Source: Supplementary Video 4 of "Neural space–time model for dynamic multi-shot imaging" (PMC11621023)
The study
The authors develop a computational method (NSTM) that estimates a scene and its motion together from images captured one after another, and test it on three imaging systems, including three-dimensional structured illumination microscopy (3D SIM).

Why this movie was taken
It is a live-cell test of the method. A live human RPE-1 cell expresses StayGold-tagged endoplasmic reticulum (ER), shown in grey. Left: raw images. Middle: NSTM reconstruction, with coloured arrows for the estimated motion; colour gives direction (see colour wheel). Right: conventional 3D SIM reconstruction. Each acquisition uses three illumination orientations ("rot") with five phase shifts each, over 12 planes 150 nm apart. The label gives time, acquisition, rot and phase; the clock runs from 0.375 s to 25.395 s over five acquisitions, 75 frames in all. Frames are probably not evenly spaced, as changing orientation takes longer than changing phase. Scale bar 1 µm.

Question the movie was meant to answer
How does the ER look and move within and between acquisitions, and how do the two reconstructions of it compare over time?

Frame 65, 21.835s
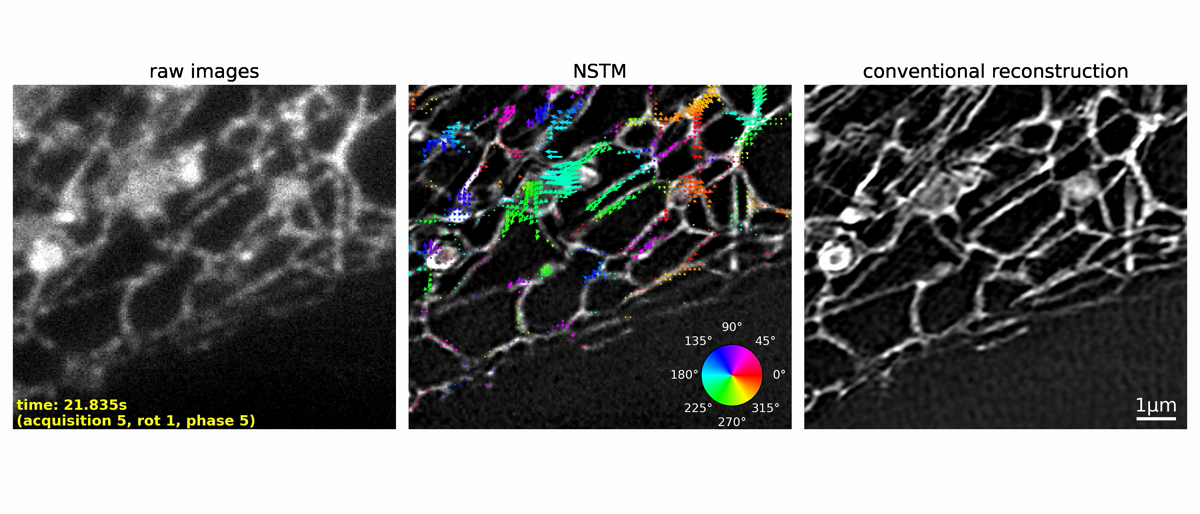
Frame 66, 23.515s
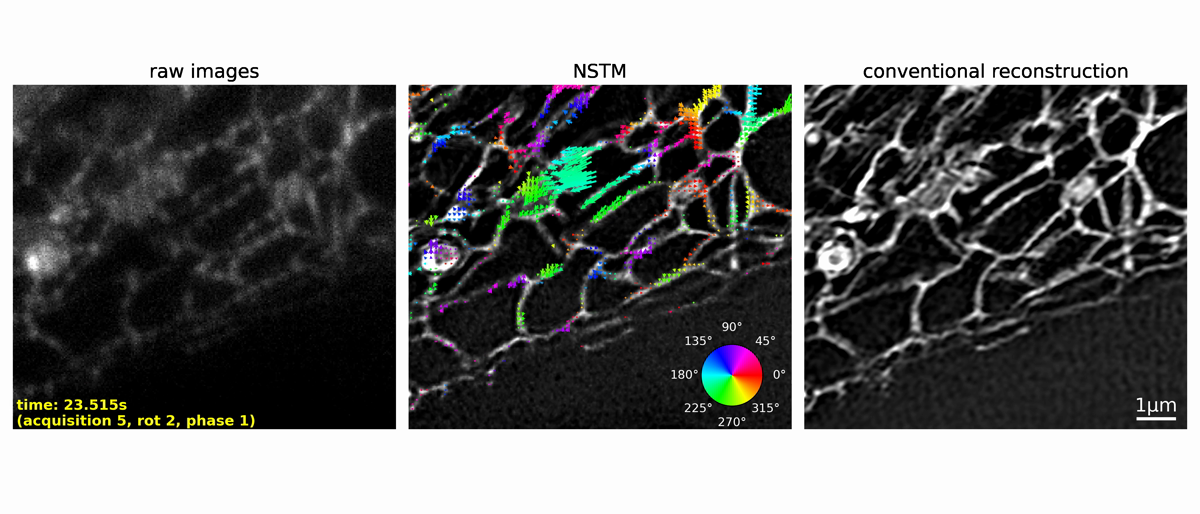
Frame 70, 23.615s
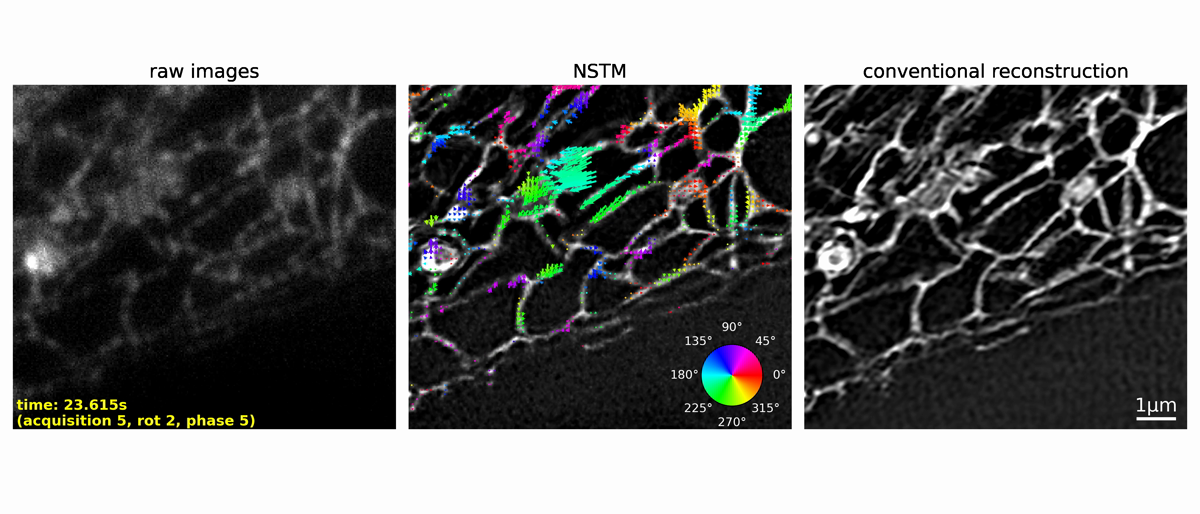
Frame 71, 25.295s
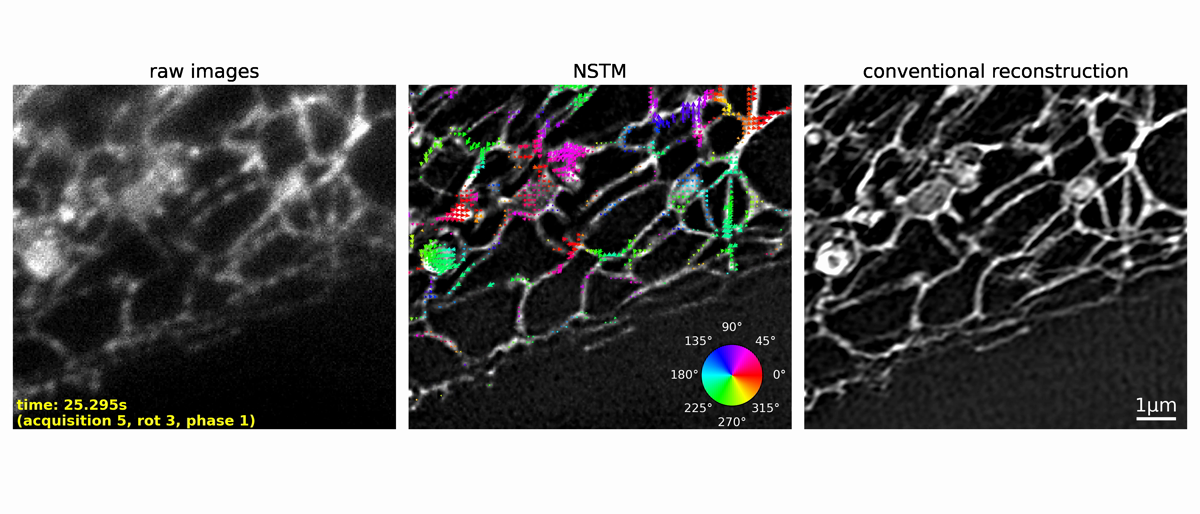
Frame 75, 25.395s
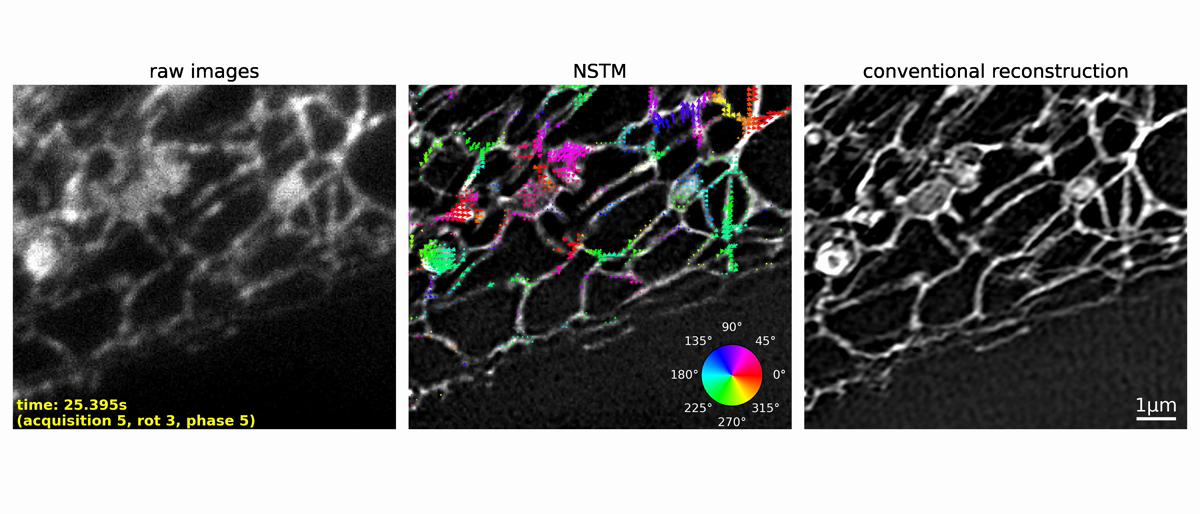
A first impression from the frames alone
A small ER patch travels through a three-way junction onto the opposite tubule. Seen: a small patch that wavered beside this junction for about 20 s slides more than 0.6 µm along its tubule in one gap, sits on the junction in every exposure at the second orientation, and is about 0.25 µm further on the opposite tubule 1.7 s later. The tubule it left looks thin and even. Inference: the junction itself hardly moves, so the cargo moves through the network rather than the network sliding. A mobile membrane domain or luminal bulge that keeps its size across a junction would be more unusual than an organelle riding a microtubule alongside.

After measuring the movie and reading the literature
Small ER patch slips past a tubule junction
Once, in one live human cell, a small bright patch of endoplasmic reticulum that had wavered beside a three-way tubule junction for about 20 seconds reappeared on the far side within about 3.5 seconds with similar brightness; when level with the junction it lay beside it, not on it.

This is one event in one cell, in one plane and one channel. Identity across the blind gaps, membrane continuity and driving force cannot be tested here.

What is seen is solid. Beside a three-way junction near the cell margin lies a compact patch labelled by an ER-lumen reporter. I tracked it in the summed raw phases, since the conventional panel blends three orientations and both reconstructions look split during the jump. For about 20 s it wavered over 0.3 µm. Between frames 65 and 66 it is displaced by 0.62 µm, and by frames 71-75 by another 0.23 µm, to the far side of the junction. The new positions appear in all five phases each time. The junction shifted about 0.1 µm and the field by under half a pixel per step. One spot is lost and one gained, with fluxes of 15.1k, 12.7k and 15.9k, and the vacated tubule is narrow.

The route differs from the first reader's. Level with the junction, the patch centre is 0.2-0.28 µm inward, in the corner between two tubules, and a fit that forces it onto the tubules or junction is worse. The same holds in the two orientations just before.

Several measurements weaken this. The off-tubule preference is clear in 7 of 15 orientations but weak in 5, including the last, where the patch may lie on the tubule. A resolved gap is present in only 2 of 13 orientations before the move. Comparable loss-gain pairs occur in 4 of the other 13 gaps in this restless network, so pairing alone does not prove identity. By fixed apertures the second step alone does not exceed background.

I therefore hold, at about 60%, that one body passed beside the junction rather than through it. Whether it is a bulge, a small sheet at a short second strand, or a separate vesicle is open: NSTM shows a hook to the junction at the end and a possible fork at the start. An organelle or microtubule pulling it is plausible but untested.

The paper does not discuss it; Fig. 4c shows the patch wavering, apparently in acquisition 3, and the supplements are silent. No other movie shows ER. Mobile luminal ER puncta of this size, some attached at three-way junctions, are known as ribosome-associated vesicles (PMC7112762). What remains new is following one patch from tubule to tubule around a stationary junction: a modest new case. Fast imaging with membrane, microtubule and endosome markers would decide it.

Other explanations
(1) Bulge or domain threading the junction (first reader's alternative). For: similar flux, hook to the junction, after crossing it may lie on the tubule centreline. Against: off the junction when level with it. The transit itself is unseen. About 15%. (2) Short second strand or sliding second junction or small sheet: in acquisition 1 the left tubule seems to fork around a dark hole, one arm to the patch. Against: upper strand weak or absent just before the move. About 20%, can overlap with the best reading. (3) One patch vanishes while another appears, or out-of-plane crossing. For: single plane, blind gaps, other loss-gain pairs in 4 of 13 other gaps. Against: similar flux, no second patch before, no residue after, new position adjacent. About 15%. (4) Junction or network sliding, or drift: junction 0.1 µm versus patch 0.85 µm. Under 3%. (5) Reconstruction artefact: present in every raw phase. Under 2%.

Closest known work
Nearest: PMC7112762 (opened, passages), ribosome-associated vesicles. Same: mobile peripheral KDEL- and Sec61-positive ER puncta, about 0.3 µm in fibroblasts and 0.5 µm in INS-1E, near microtubules, some attached to ER as part of three-way junctions. Differs: no passage past a resolved junction in what I read; ribosomes and identity untested here. Left as new: one patch followed from one tubule to the next around a stationary junction. PMC6742417 (opened, passages): luminal blobs along peripheral tubules at spatially defined sites, and cites GI-SIM bulges and constrictions; not a body changing tubule. PMC8355327 (opened, passages): active tubule motion attributed to motors and trafficking organelles. PMC6314542 (opened, passages): dynamic nanoholes in ER sheets. PMC11318672 (abstract only): mitochondria hitchhike with tubular ER. PMC8486381 (abstract only): misfolded prohormone condensates in ER tubules.

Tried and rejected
Drift and network sliding: measured, too small. Reconstruction artefact: present in raw phases. Conventional panel for position: a moving-window composite showing signal at both sites in frames 66-70. NSTM as tracker of the jump: also shows signal at both sites, arrows cover the patch. A constant side offset throughout, including after crossing: claimed in my first draft, withdrawn after a check. A steady gap between patch and tubule: not supported. The unconstrained Gaussian amplitude and size are unstable, so flux is template-subtracted. I searched for other loss-gain pairs but did not inspect whether any is another patch crossing a junction.

